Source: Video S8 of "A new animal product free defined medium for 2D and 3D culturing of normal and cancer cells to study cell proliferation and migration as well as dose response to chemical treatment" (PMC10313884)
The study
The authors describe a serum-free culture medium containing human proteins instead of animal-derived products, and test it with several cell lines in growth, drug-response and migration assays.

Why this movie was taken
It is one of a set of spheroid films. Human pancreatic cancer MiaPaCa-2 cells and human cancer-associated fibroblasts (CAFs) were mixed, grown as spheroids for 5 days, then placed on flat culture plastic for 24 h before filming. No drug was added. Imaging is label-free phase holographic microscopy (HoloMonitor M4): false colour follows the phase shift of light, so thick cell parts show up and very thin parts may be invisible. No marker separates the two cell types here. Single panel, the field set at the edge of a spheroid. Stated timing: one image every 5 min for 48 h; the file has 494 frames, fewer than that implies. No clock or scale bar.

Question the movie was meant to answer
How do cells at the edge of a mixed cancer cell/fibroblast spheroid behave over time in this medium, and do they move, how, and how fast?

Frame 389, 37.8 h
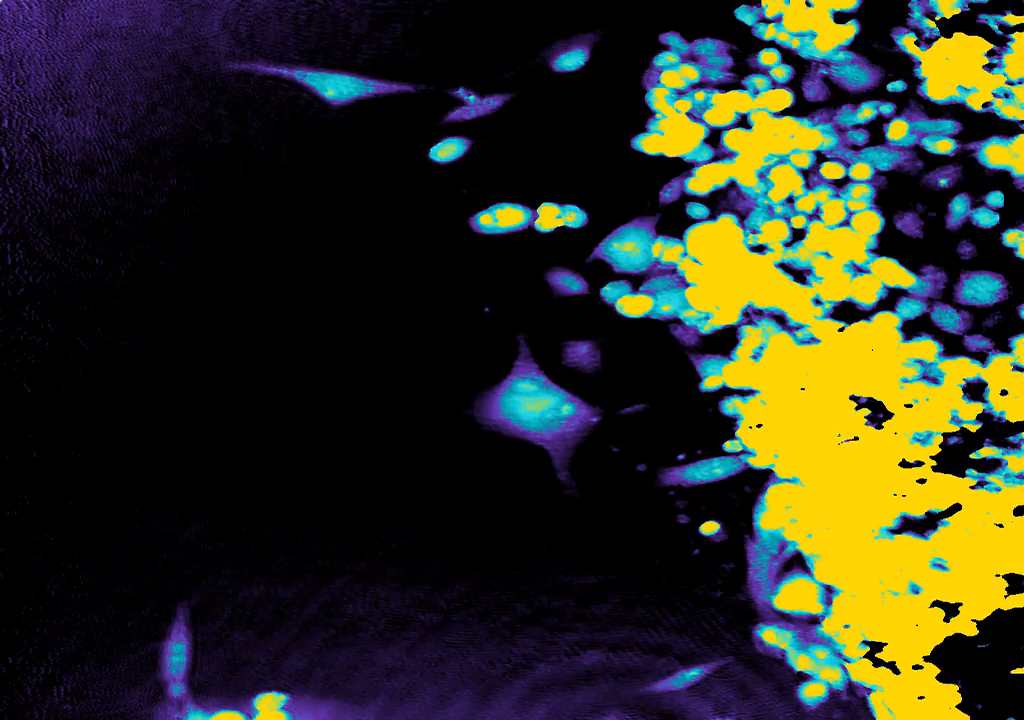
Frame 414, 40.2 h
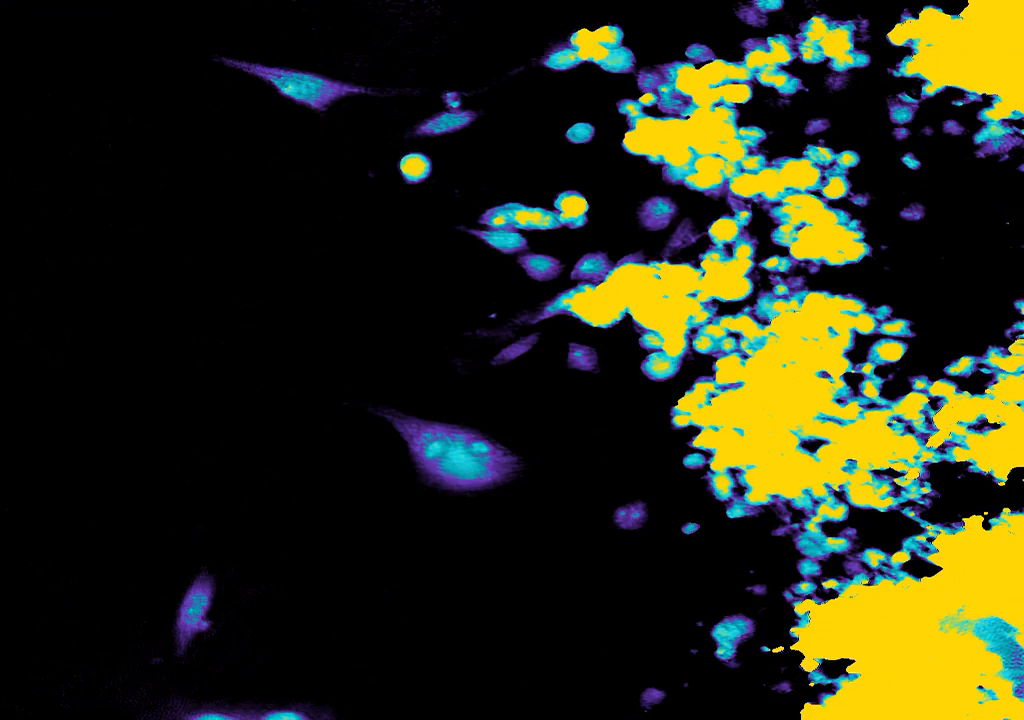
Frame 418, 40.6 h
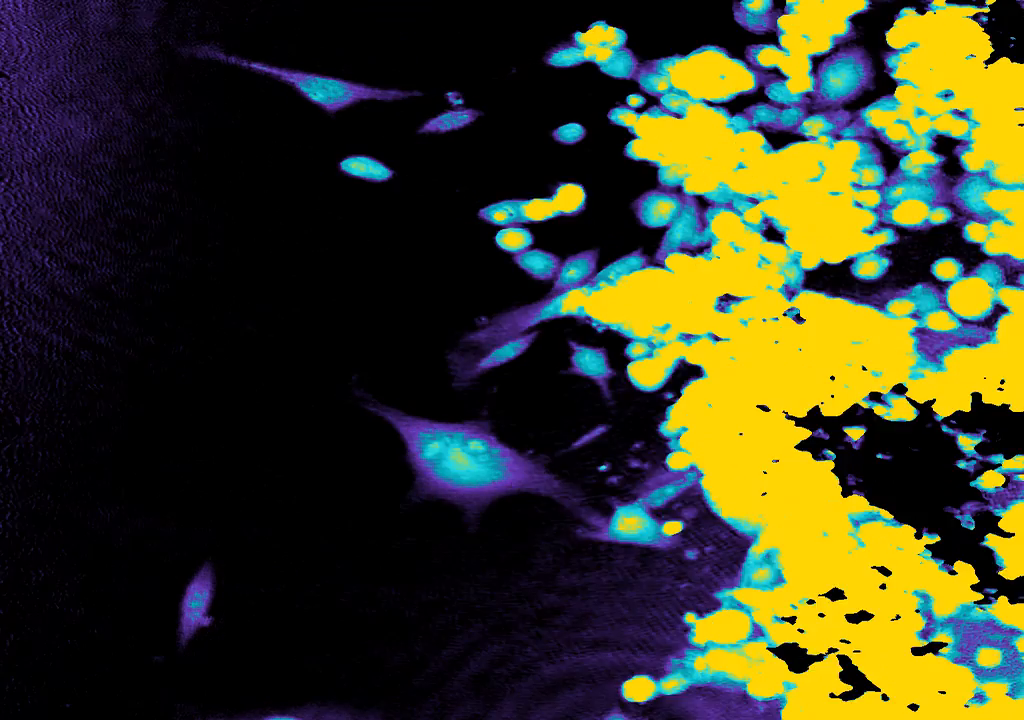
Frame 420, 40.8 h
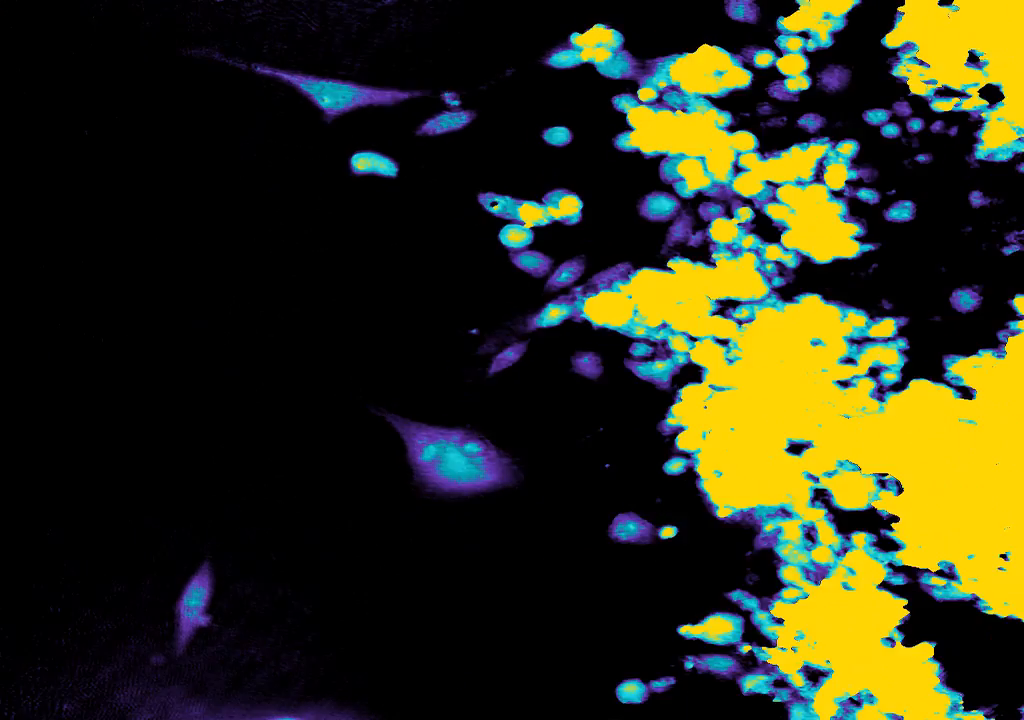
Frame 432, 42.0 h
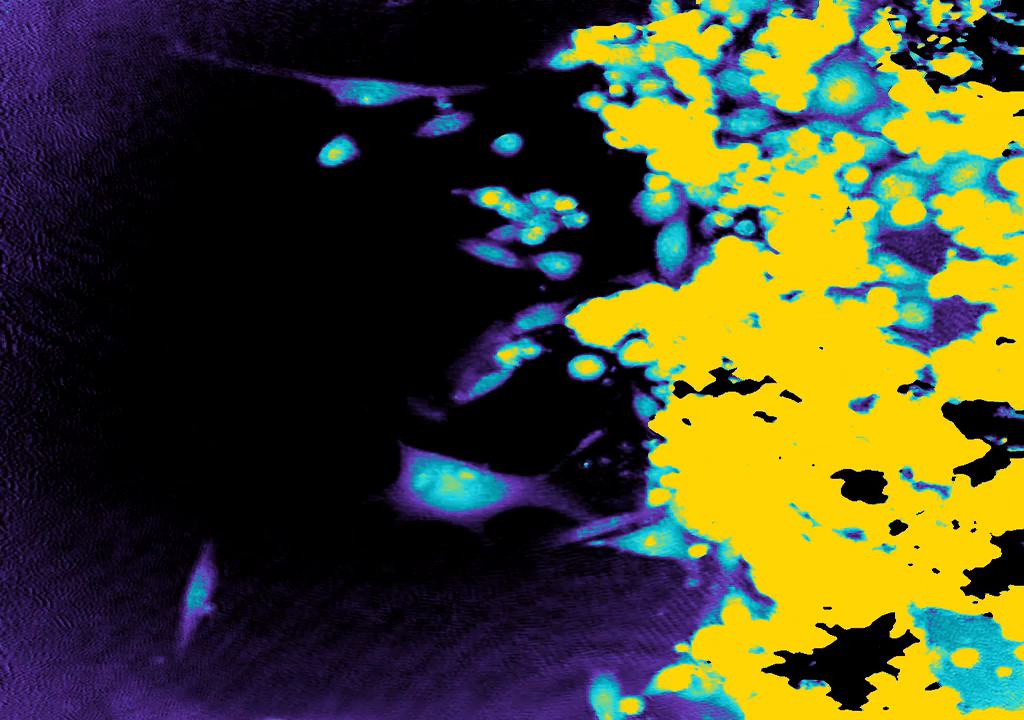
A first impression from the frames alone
Spindle cells leaving the rim line up along the big cell's former track, not toward where it is now. The big cell leaves almost straight outward (34-41 h), then bends toward the lower part of the field. From about 42 h small spindle cells stream from the rim. In the 45.2-48.0 h frames their file lies on the strip the big cell and its tail occupied at about 38-41 h, although that cell has since moved away sideways. If real, followers may be using something left on the plastic (matrix, adhesion remnants, a lasting thin strand) rather than being pulled or attracted by the leader. Fibroblast-laid tracks guiding carcinoma cells are known from other work, but neither cell type is identified here. Chance is possible, because the stream also begins at an active part of the rim.

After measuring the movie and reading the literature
Trailing cells touched the big cell's tail
Behind the one large cell tested, small cells lie partly on ground it used to cover, but they had been touching its tail for about two hours before it slipped away and fit its old position no better than shifted copies, so this single case gives no evidence of a trail left on the plastic.

A large cell leaves the rim of a mixed MiaPaCa-2/fibroblast spheroid, moves straight out, then turns down the field. The first reader saw small spindle cells later lying on ground it had covered and suggested a trail on the plastic. What follows concerns one large cell and one file.

What could not be tested comes first. Cell type, deposits on the plastic and the effect of breaking contact are beyond this label-free movie. The test that could be run went against a specific match: shifting the old footprint gives overlaps as good as the true place in 17-31% of shifts, and modest rotations of the 38-41 h footprint fit better. That test finds the big cell's own recent footprint (4% of shifts as good), but a longer-lag control failed (34%), so it has limited power.

The file exists and partly overlies old ground, but mostly ground held at 41-45 h (39-67% of pixels) rather than 38-41 h (9-29%). It lies 30-100 px from the nucleus path at x 480-540.

The followers were not late arrivals. A spindle cell stands near the tail from about 38-39 h, mostly without contact: gap of 6 px or less in 8 of 47 frames at 388-434. Contact is then found in 16 of 22 frames at 42.2-44.2 h (10 of 22 with a stricter threshold), and in 2 of 16 frames at 457-472, when the leader's rear has parted and it moves away. The follower extends into the gap, then stalls. Display-floor jumps make single frames unreliable.

A strand and one more cell seem to join the file to the leader's later position, but segmentation recovers an unbroken link in only 1 of 34 frames. A second long cell leaving the top of the spheroid has an empty wake, even with a rear strand at frame 463. That speaks against a general trail effect and also against strands being enough.

In four other movies no clear second case was found. Both fibroblast-free ones show chains or tongues of cells behind spindle cells.

My reading, inferred from one contact sequence, is that the file's line was set while a follower was joined to the tail (about 55%), with ordinary rim spreading close behind (about 32%). A trail is not excluded (about 10%).

The source paper reports fibroblasts ahead of cancer cells and faster closure, but no file or track. Fibroblast-deposited tracks guiding cancer cells are published (PMC10431708), as are carcinoma cells following fibroblasts (PMC4782997). This case adds little.

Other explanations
1. General outward spreading of an active rim, aligned by chance (about 32%). For: the rim sheet advances at many heights (edge from about x 632 to 516 at y 360-420 and from 707 to 517 at y 420-480, between frame 418-400 and 494; estimates noisy); at least one cell leaves the lower rim off the footprint (near x 560, y 620 at frame 463); spindle cells stream in tongues in the CAF-free MiaPaCa-2 movie; 17-31% of shifted footprints fit as well. Against: this file starts where the tail contact was.

2. Trail on the plastic guiding followers (about 10%). For: 39-67% of file pixels are on 41-45 h ground and 9-29% on 38-41 h ground; such trails are published; the longer-lag control failed, so a real trail effect could be missed. Against: the file lies 30-100 px off the nucleus path at x 480-540, most of the old body area stays empty, the tip stalls from about frame 462, and the one other departing long cell leaves an empty wake. Phase imaging cannot see a deposit, so it is not excluded.

3. Display or segmentation artefact (about 3%): floor changes hide strands, but the cells are real.

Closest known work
Nearest opened: PMC10431708 (Sci Adv 2023). Migrating CAFs deposit membranous, beta5-integrin-dependent tracks; MDA-MB-231 cells adhere to and migrate along them. Same: the proposed mechanism. Differs: visible, labelled tracks and known cell types; neither exists here.
PMC4782997 (opened; PLoS One 2016): CAFs lead and salivary adenoid cystic carcinoma cells follow the CAF track into Matrigel. Same: leader and followers. Differs: 3D gel, labelled cells.
PMC8257581 (abstract only): migration guided by long-lived spatial memory.
PMC9091308 (abstract only): hyaluronan-coated vesicle-rich trails, MCF10CA cells.
PMC7140612 (abstract only): N-cadherin-expressing cancer cells and CAFs lead collective migration.
Left as new: only the setting, one unlabelled event in this medium.

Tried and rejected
First colour-to-scalar conversion overflowed 8 bits and gave broken masks; redone in a check. First track of the big cell failed from a wrong start point; redone in a check. Whole-footprint vertical shifts: 381-417 fits best at +60 px (0.72 against 0.43 at zero), 418-460 at -20 px (0.48 against 0.44); neither peaks at its true place. Rim-edge figures in a check are unstable in some rows. My earlier statement of near contact from 38-39 h is narrowed: the a check count shows mostly no contact before 42 h. My earlier statement that a strand links file and big cell after release rests on eye only; segmentation does not confirm it.

